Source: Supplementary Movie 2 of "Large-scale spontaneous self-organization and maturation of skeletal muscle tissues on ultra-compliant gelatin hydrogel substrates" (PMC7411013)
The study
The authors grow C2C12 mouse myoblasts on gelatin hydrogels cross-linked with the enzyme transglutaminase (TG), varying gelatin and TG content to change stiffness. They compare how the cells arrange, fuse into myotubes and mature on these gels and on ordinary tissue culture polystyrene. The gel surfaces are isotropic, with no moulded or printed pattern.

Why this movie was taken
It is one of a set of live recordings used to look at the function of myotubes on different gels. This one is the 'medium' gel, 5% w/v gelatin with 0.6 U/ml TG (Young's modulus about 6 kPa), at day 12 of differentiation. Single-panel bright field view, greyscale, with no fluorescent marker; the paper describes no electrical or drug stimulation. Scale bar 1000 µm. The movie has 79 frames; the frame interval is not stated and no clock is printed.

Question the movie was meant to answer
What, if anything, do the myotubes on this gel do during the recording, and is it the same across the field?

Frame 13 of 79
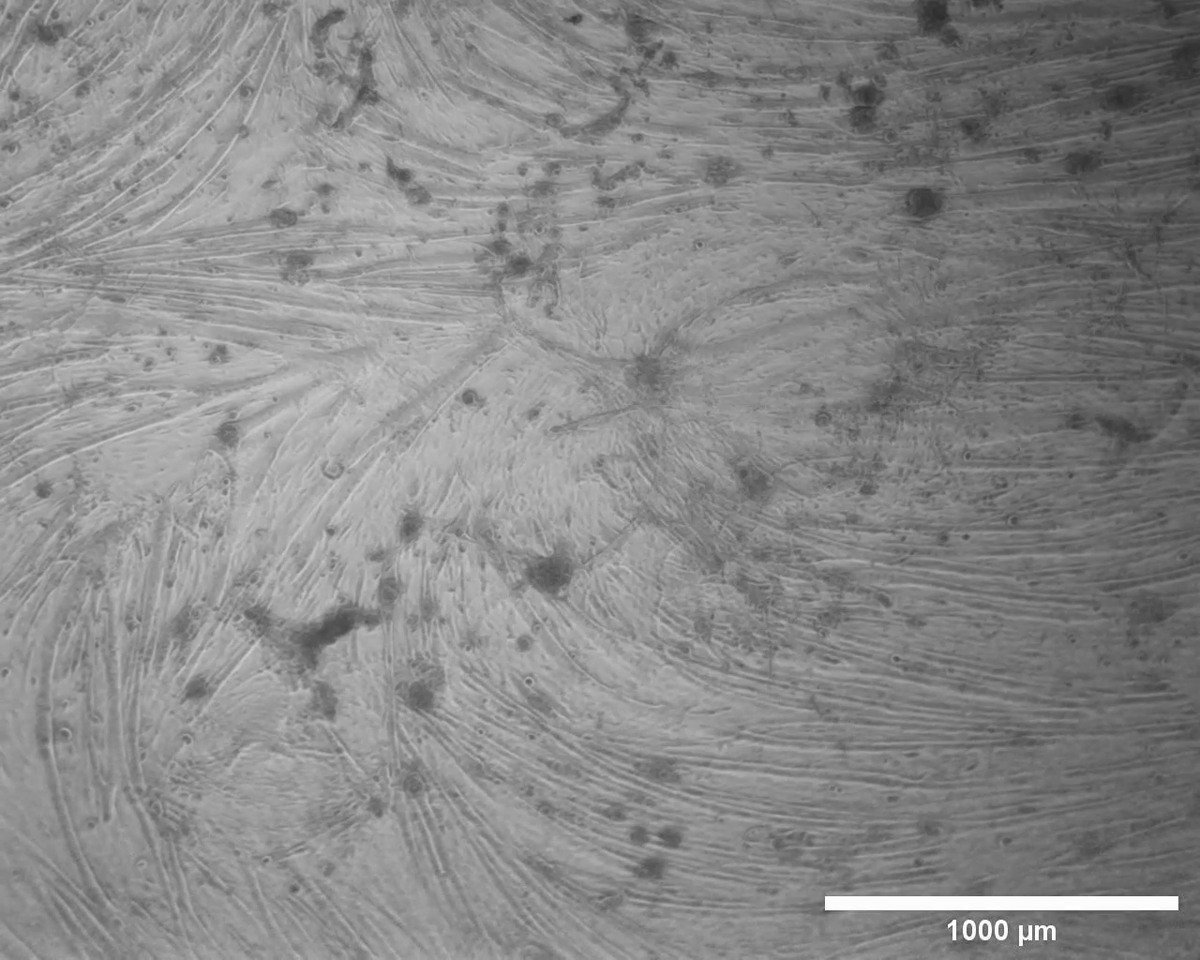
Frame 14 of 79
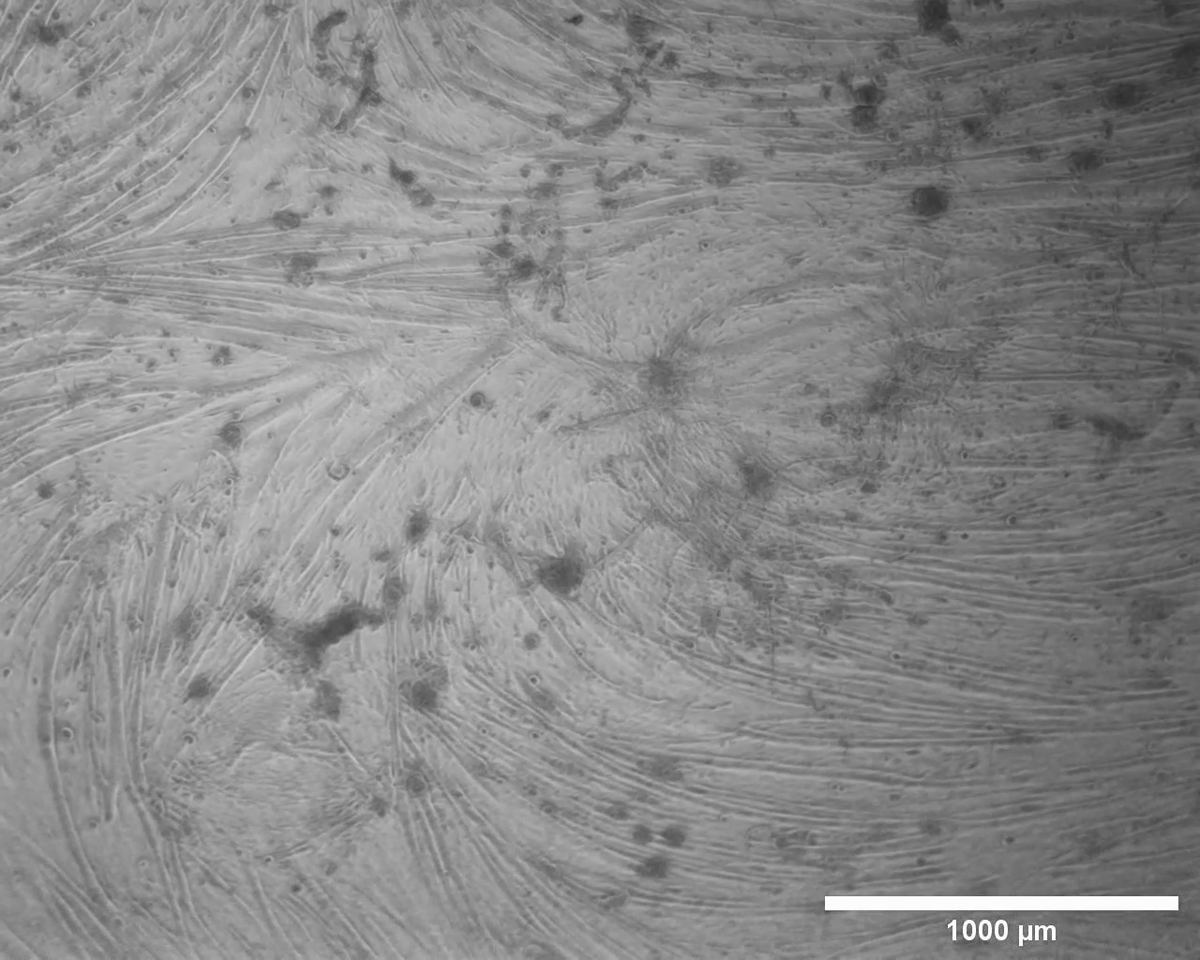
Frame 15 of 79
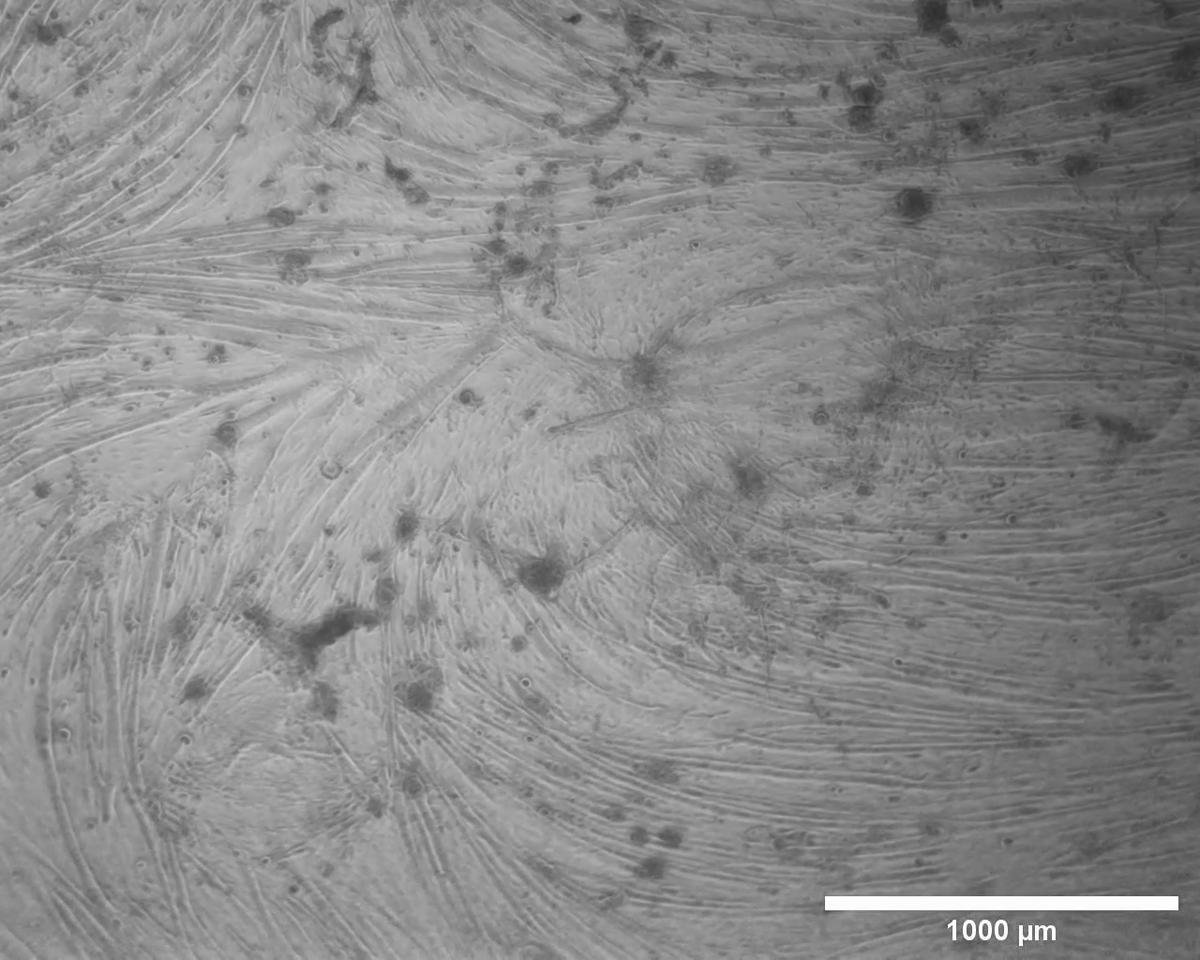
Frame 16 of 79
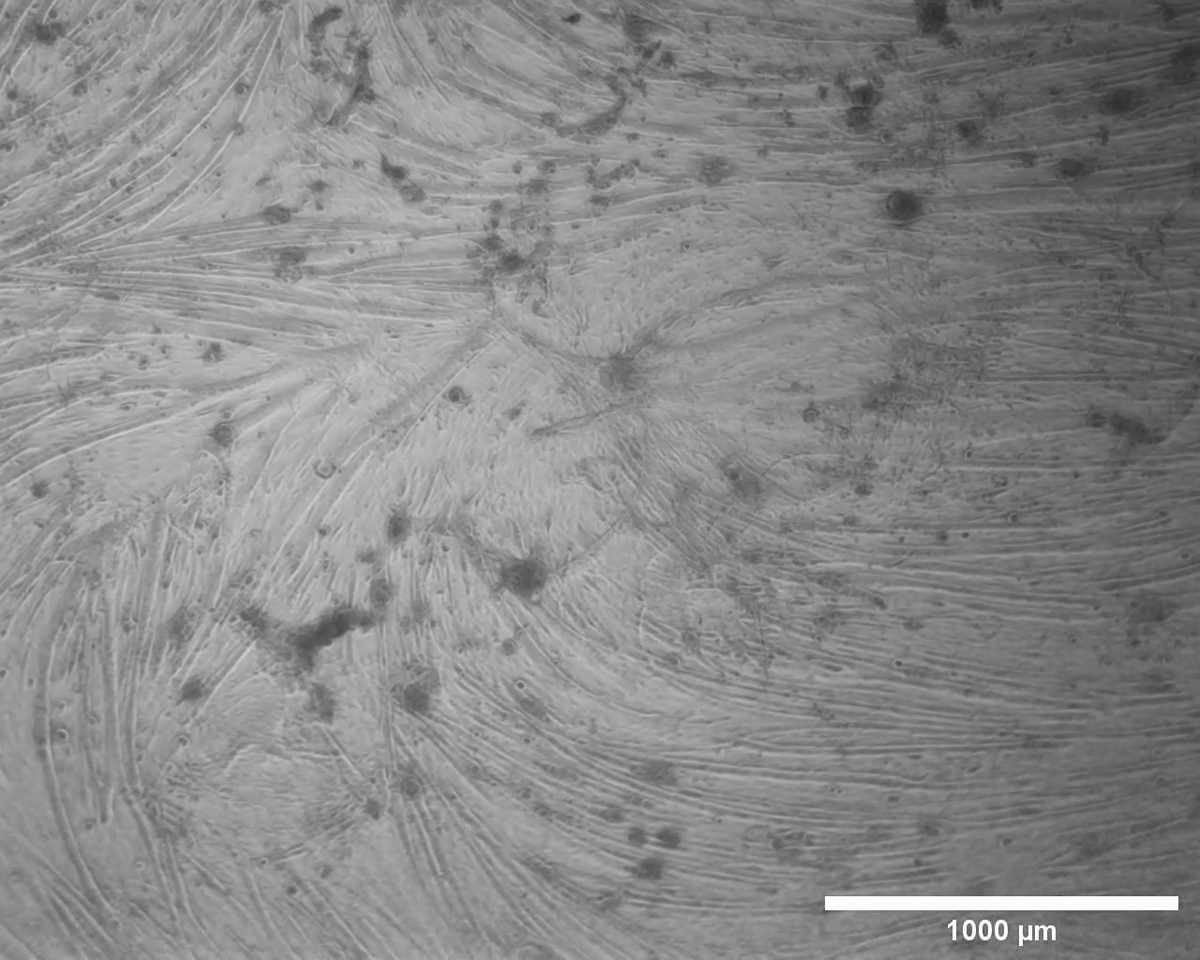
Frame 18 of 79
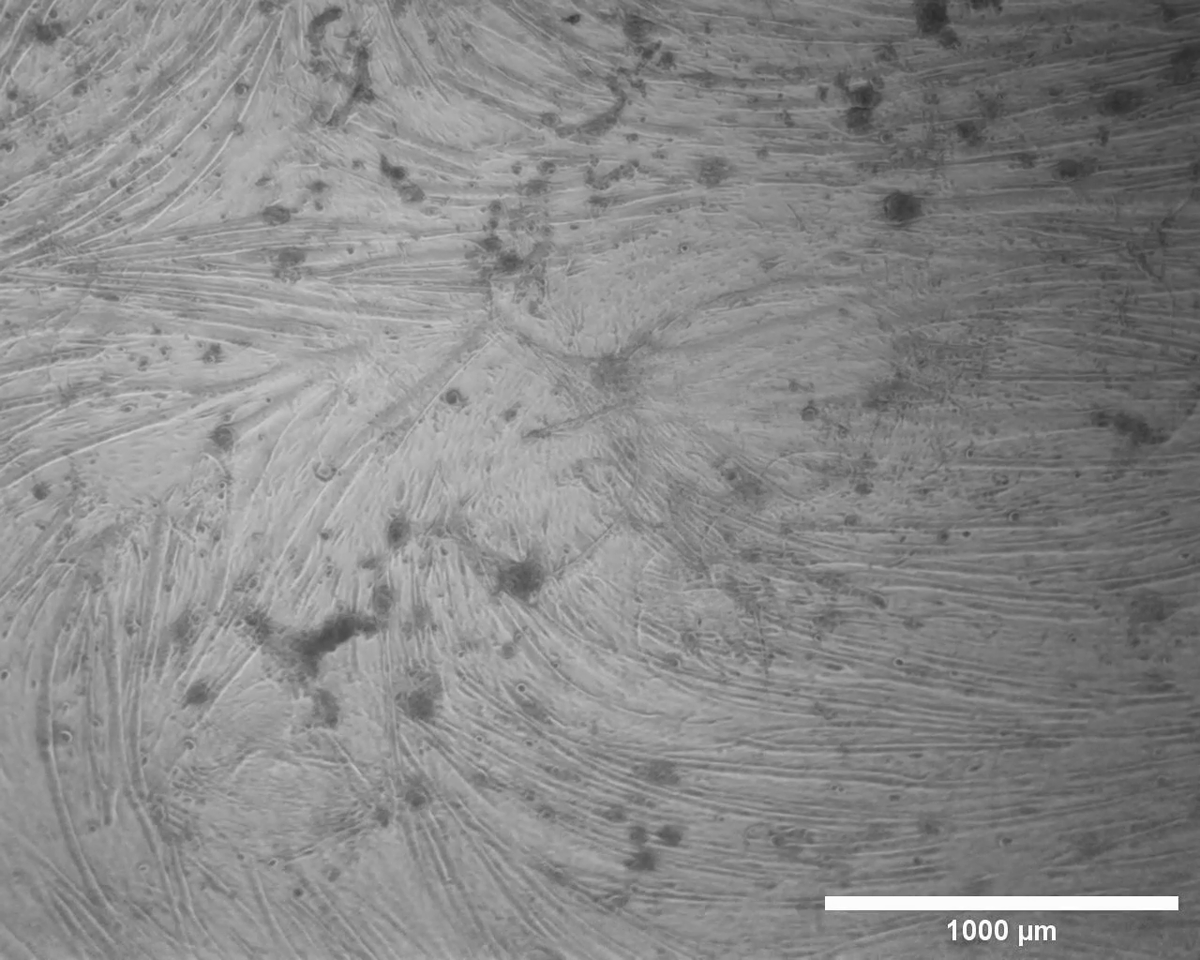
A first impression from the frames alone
A millimetre-scale group fires as one near all-or-none unit, whether it has rested briefly or for long. Seen: both ends of a stretch of about 1.5 mm move inward in the same frame step, and markers beside the straight bundles join in. No travelling front is resolved. The three peak knot shifts are all about 135-140 µm, although the second twitch follows the first after only one or two frames of rest and the third after about 30. Relaxation takes a similar number of frames each time. Established knowledge: separate skeletal fibres in mature muscle are activated by nerve and are not broadly coupled by gap junctions. Inference: without nerve or described stimulus, this unity needs a very long or branched syncytium, residual gap-junction coupling, fast mechanical triggering, or one strong subset dragging the rest. Equal size after short and long rest also suggests little fatigue, potentiation or calcium-store depletion.

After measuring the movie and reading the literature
Muscle sheet twitches as repeatable, separate patches
In one nerve-free sheet of cultured mouse muscle, a patch about 1.7 by 1 mm shortened three times by nearly the same amount after short and long pauses, dragging the tissue around it, while at least three other patches twitched on their own schedules.

The first reader saw a central group of muscle tubes twitch three times as one unit and by nearly the same amount. The pixels bear out the equal size in 3 of 3 twitches: the knot moves 137, 137 and 136 µm, although it had only two near-rest frames before the second and more than thirty before the third. The shortening maps are almost identical (r above 0.99), and no half-sized central event occurs in the recording.

What makes the group act together was not tested and cannot be from bright field alone: that needs calcium or voltage imaging, cell labelling or a gap-junction blocker.

Two corrections matter. The knot and clump are not the ends of the contracting stretch. Shortening is concentrated to their right, in a core of about 1.7 by 1 mm; the knot is at its margin, the clump outside, tissue on the left is stretched, and about 5 mm² around the core is carried along. So part of the apparent unity is passive drag. Second, the field is not one unit. A lower-right patch fires seven times, every 11 to 11.5 frames, a lower-left patch three times, a top patch once. Both repeating patches also keep nearly the same size.

Nor is the unity perfect. Sites in the moving area keep a fixed order, spread over about 0.25 frame here and 0.9 frame in movie 1. Whether that is conduction, slower mechanics or staggered sub-groups is open.

The likeliest account (about 60%, inferred) is a patch of quickly coupled myotubes giving one twitch per event. Nerve-free rat myotubes are known to fire in apparent synchrony over 0.8 mm, attributed to coupling, incomplete fusion or branching. A few strong bundles dragging weak neighbours remains possible (about 30%).

The equal size is less surprising than it sounds: a twitch after near-full relaxation normally repeats. Movie 1 supports it best, with 18 twitches varying by 4% and no link to rest (r -0.06); a crude sum had hinted at one (r -0.44), but overlapping tails give part of that. Movie 4 shows fused contractions about twice a twitch, so size is not fixed in every culture; movie 3, on stiff gel, shows no large unit.

All three central twitches follow another patch within 1.6 frames, but the result fades with other windows (p 0.013 to 0.39), and the lower-right patch fires alone four times of seven. It is a weak lead.

The source paper says contractions look more concerted on soft and medium gels, without stringent analysis. This is a measured new case of a known kind.

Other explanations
(1) A few strong bundles, or slightly staggered sub-groups, drag the rest: about 30%. For: most of the moving area is passive, tracking is weakest in the core, site timing is in a fixed staggered order. Against: core shortening is about 1 mm wide with a reproducible map.
(2) Mechanical triggering as the source of unity inside the core: under 10%. As a link between patches it is weak: 3 of 3 central twitches start 0 to 1.6 frames after a lower-right or lower-left onset (circular-shift p 0.013), but the windows were chosen after the fact and other windows give p 0.025-0.39. The lower-right patch fires 4 of 7 times (25, 36, 47, 70) with no central twitch.
(3) Stage motion, focus jump or duplicated frames: under 1%. Motion converges, returns to zero, differs between patches, and no frames repeat.
(4) One field-wide syncytium: excluded for this field by independently firing patches.

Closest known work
Nearest: PMC5095645 (opened, passages): nerve-free rat myotubes fire spontaneous bursts in apparent synchrony over 0.8 x 0.8 mm, attributed to electrical coupling, incomplete fusion or branching. Same: spontaneous synchrony at about a millimetre without nerve. Differs: rat primary cells, electrical recording, no contraction maps, variable spike size. Left as new: a strain map of a contracting core and its passive surround, twitch size against rest, and separate patch schedules in C2C12.
PMC7411013 (source, opened): concerted contraction, qualitative.
PMC12717204 (opened, passages): C2C12 on ultra-compliant gelatin, spontaneous twitching at 3 weeks; no unit mapping in passages.
PMC6555731 (opened, passages): spontaneous contraction of C2C12 on patterned gelatin as a video; no synchrony analysis seen.
PMC10427763 (opened, passages): optogenetic contractility by image velocimetry (abstract); no match on synchrony.
PMC4924097 (opened): no match for spontaneous, twitch or synchron.

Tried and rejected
Travelling front: timing differences are reproducible, but conduction was not separated from mechanics, so no direction or speed is claimed. Dependence of size on rest in movie 1: the raw 3-frame sum hinted at it (r -0.44); the overlap-corrected fit does not (r -0.06). Decline of the clump from twitch 1 to 2: matches lower-right co-firing. Patch triggering: not robust to window. Isolated 67 px arrows in frames 20-21 and 60 are tracking errors, removed by median filter. First script on the other movies returned nothing, redone at half size. ICA of movie 3 had outlier vectors; used only to say motion is small and not one component.

